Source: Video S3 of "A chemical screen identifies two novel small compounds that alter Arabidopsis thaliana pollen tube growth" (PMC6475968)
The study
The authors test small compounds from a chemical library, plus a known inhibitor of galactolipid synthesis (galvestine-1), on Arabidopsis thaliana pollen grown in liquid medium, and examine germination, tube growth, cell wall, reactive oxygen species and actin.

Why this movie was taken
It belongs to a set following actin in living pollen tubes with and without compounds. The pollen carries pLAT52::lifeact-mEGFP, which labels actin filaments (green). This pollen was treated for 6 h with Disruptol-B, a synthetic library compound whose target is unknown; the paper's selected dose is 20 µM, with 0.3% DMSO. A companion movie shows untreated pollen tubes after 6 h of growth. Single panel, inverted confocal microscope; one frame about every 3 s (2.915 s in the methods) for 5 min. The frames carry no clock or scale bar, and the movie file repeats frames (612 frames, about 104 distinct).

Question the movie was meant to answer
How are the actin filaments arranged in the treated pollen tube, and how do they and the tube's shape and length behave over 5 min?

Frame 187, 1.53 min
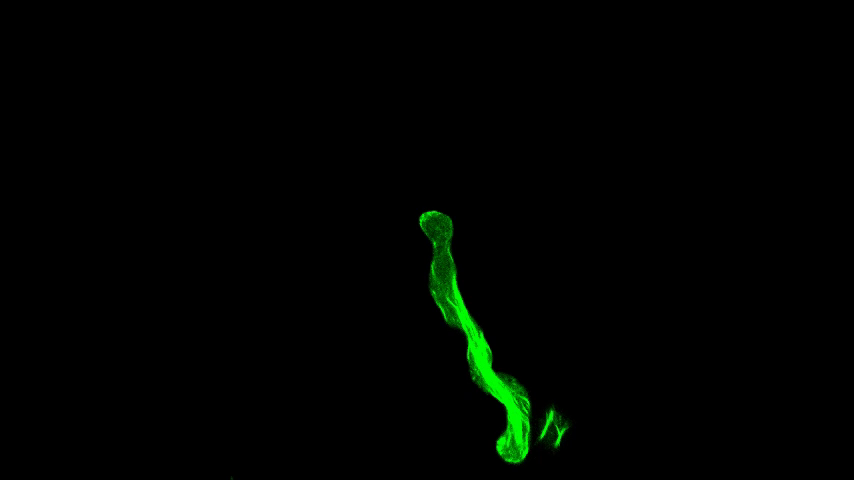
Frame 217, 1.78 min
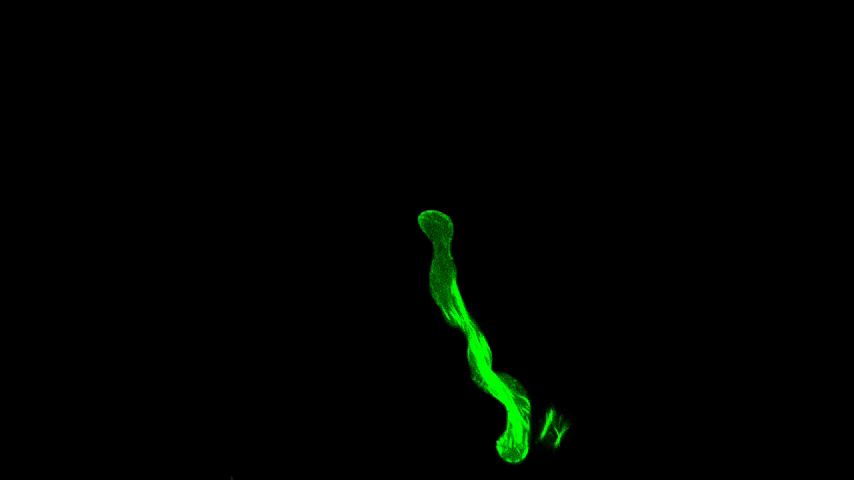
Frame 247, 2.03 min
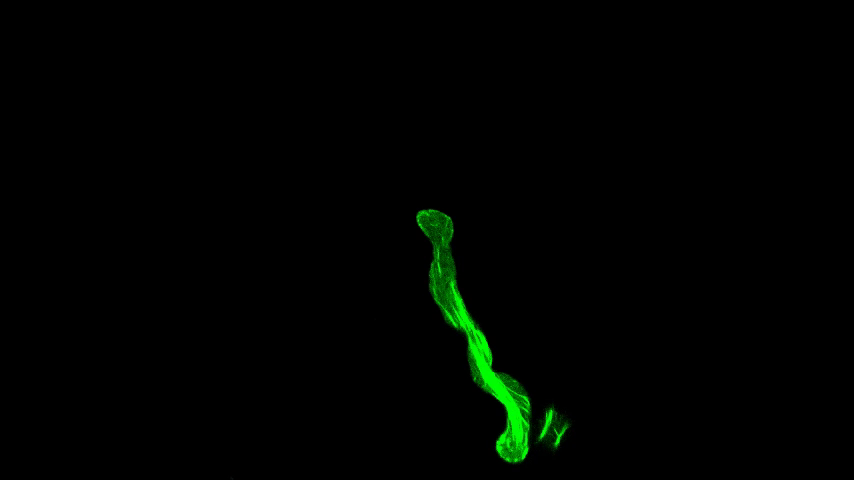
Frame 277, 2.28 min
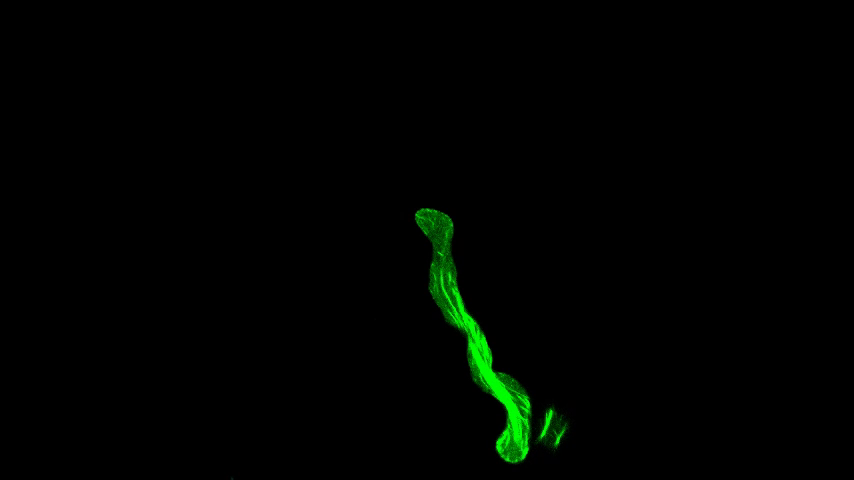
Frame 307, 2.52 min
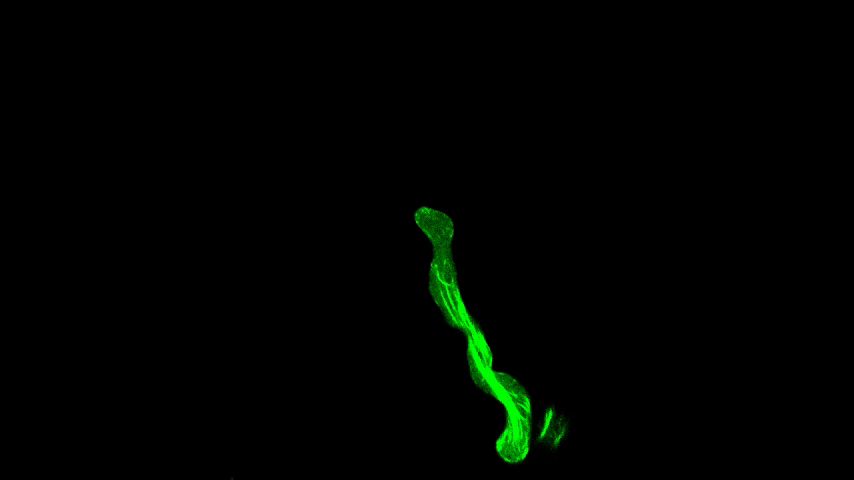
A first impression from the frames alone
A nearly paused, swollen apex restarts growth as a narrower, off-axis finger and abandons the old dome. Seen: the dome outline barely moves for about the first minute. One shoulder then bulges from about 1.3 min, becomes pointed, and by 3.56 min is a narrow finger that keeps elongating while the old dome corner and shank hold still. The tube gains about 1.2 dome widths, mostly after 2 min. Known: a pollen tube extends only where secretion feeds a yielding wall. Inference: the treated tube has not lost the ability to grow. It loses and re-establishes a focused growth site, leaving the old dome as a fixed bulge. This would explain a winding, bulged tube without growth arrest, and makes polarity maintenance or wall yielding a candidate for what Disruptol-B affects. One tube cannot establish a drug effect.

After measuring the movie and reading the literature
Swollen pollen tube tip restarts sideways after pause
One pollen tube treated with Disruptol-B sits nearly still with a swollen end for under a minute, then grows a narrower new tip from one side of the swelling while the rest of the swelling stays put, an event the source paper already describes.

What cannot be tested comes first: this is one event in one Disruptol-B tube, without a ROP1 or wall reporter, z-stack or repeated sampling. Cause and drug effect are therefore untested here.

A pollen tube lengthens only at its apex, so its shape records where growth was allowed. This tube starts as a dome about 32 px wide on a neck of 19-20 px. It hardly lengthens for about 0.7 min, then speeds up, with half-minute rates going from below 1 to 10-15 px/min. It gains 38.5 px, or 1.2 dome widths. Sustained extension comes from the left shoulder, whose mean radius goes from 17 to 39 px; the opposite flank changes by under 1 px and the shank does not drift. The observation is real.

Three details narrow it. The shoulder creeps slowly before the visible bulge. The finger is narrower than the dome but equals the neck, so growth returns to the previous calibre. Its direction swings left and then bends most of the way back.

The event is absent from both other movies (0 of 2). The untreated tube never pauses, though it too is wavy, with up to three smaller width maxima against five; bulges alone are therefore weak evidence. After its restart the treated tube is no slower than the untreated one in pixels, magnification being assumed equal. The Disruptol-A tube does not advance.

I asked whether actin marks the new site beforehand. Signal near the edge becomes biased to the shoulder at 0.68-0.78 min, but extension there is first measurable at 0.68 min, and nearby cytoplasm shows the same bias. No lead is shown.

The first reader's reading, a growth site lost and refocused with the old dome left as a bulge, fits the pixels and is already in the source paper. Its text says distortion zones were the expanding tip, which stopped and gave rise to a new tip, and that they label more brightly for weakly methylesterified pectin. It reports RIC4 wandering from side to side of the dome with slow growth and repeated direction changes; Fig. S4 shows the same sequence in one further Disruptol-B tube. Against a general claim, tip width at 5 um is not significantly raised by Disruptol-B, and the share of abnormal tubes carries no significance mark. Active ROP1 shifting before turning is also known in guided tubes.

The finding is confirmed in one tube, and its interpretation is supported as the paper's own. What this check adds is timing and widths.

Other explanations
1) Finger already present out of focus and tilting into the section (about 0.04). Deciding z-stack does not exist. Against: nested outlines spreading from the shoulder, fixed shank and flank, about 60% gain in area; the Fig. S2 transmitted-light overlay shows the tip passing its 0 s line only late (low resolution). 2) Drift or signal change (under 0.01): drift at most 0.25 px, whole-field signal barely changes. 3) Ordinary pausing or turning, not a drug effect (about 0.2). For: the untreated tube is also wavy, with 3 width maxima of at least 3 px prominence at the end (1 at the start), against 5 in the treated tube; its last half minutes are slower than its first; one control tube cannot exclude pauses. Against: its bulges are smaller (26-30 against 27-35 px), and it neither pauses nor makes an offset finger. Population data: phenotype tubes 9.2% with Disruptol-B against 2.1% in DMSO, unmarked for significance, and length 101.8 against 845.6 um, marked. 4) Stiffened wall in the old dome, growth escaping where wall yields (about 0.25, not exclusive). For: brighter LM19 in abandoned zones; superoxide stain lower at 6 h. Against: order of events unknown, no wall stain in the movie.

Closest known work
Nearest: PMC6475968 (source, opened): same compound, sequence and interpretation, in text and Fig. S4. What is left as new: only per-frame timing and widths for this one tube. PMC5698331 (opened, passages): active ROP1 (CRIB4-GFP) shifts to a new site before an Arabidopsis tube turns, and the model gives wider tubes when exocytosis falls; same kind of refocusing, but guided turning without drug, pause or abandoned dome. PMC5942846 (opened, passages only): pgkc-1 disturbs ROP signalling and polarity; no pause-and-restart passage found. PMC5627395 (not opened, abstract opening): spermine temporarily blocks pear tube growth, then apical changes. PMC6030205 (not opened, abstract opening): REN4 restrains active ROP1. The Yariv new-tip result is known here only as cited by the source paper.

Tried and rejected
Actin leading growth: shoulder/old-flank ratio at three rim depths; no lead. Lag correlation of that ratio with area growth is weak, at most 0.41 with growth 6 s later. Reading earlier bulges as past restarts: the treated tube has 5 width maxima, but the untreated tube has up to 3 smaller ones, so bulge counts alone do not show past restarts. Drift, fading and focus rejected as causes. Speed against control: whole-clip averages 7.9 (treated) and 9.1 px/min (untreated); after restart the treated tube reaches 10-15 px/min. Equal magnification is assumed, so no speed difference is claimed, and this clip does not show sustained slowness.

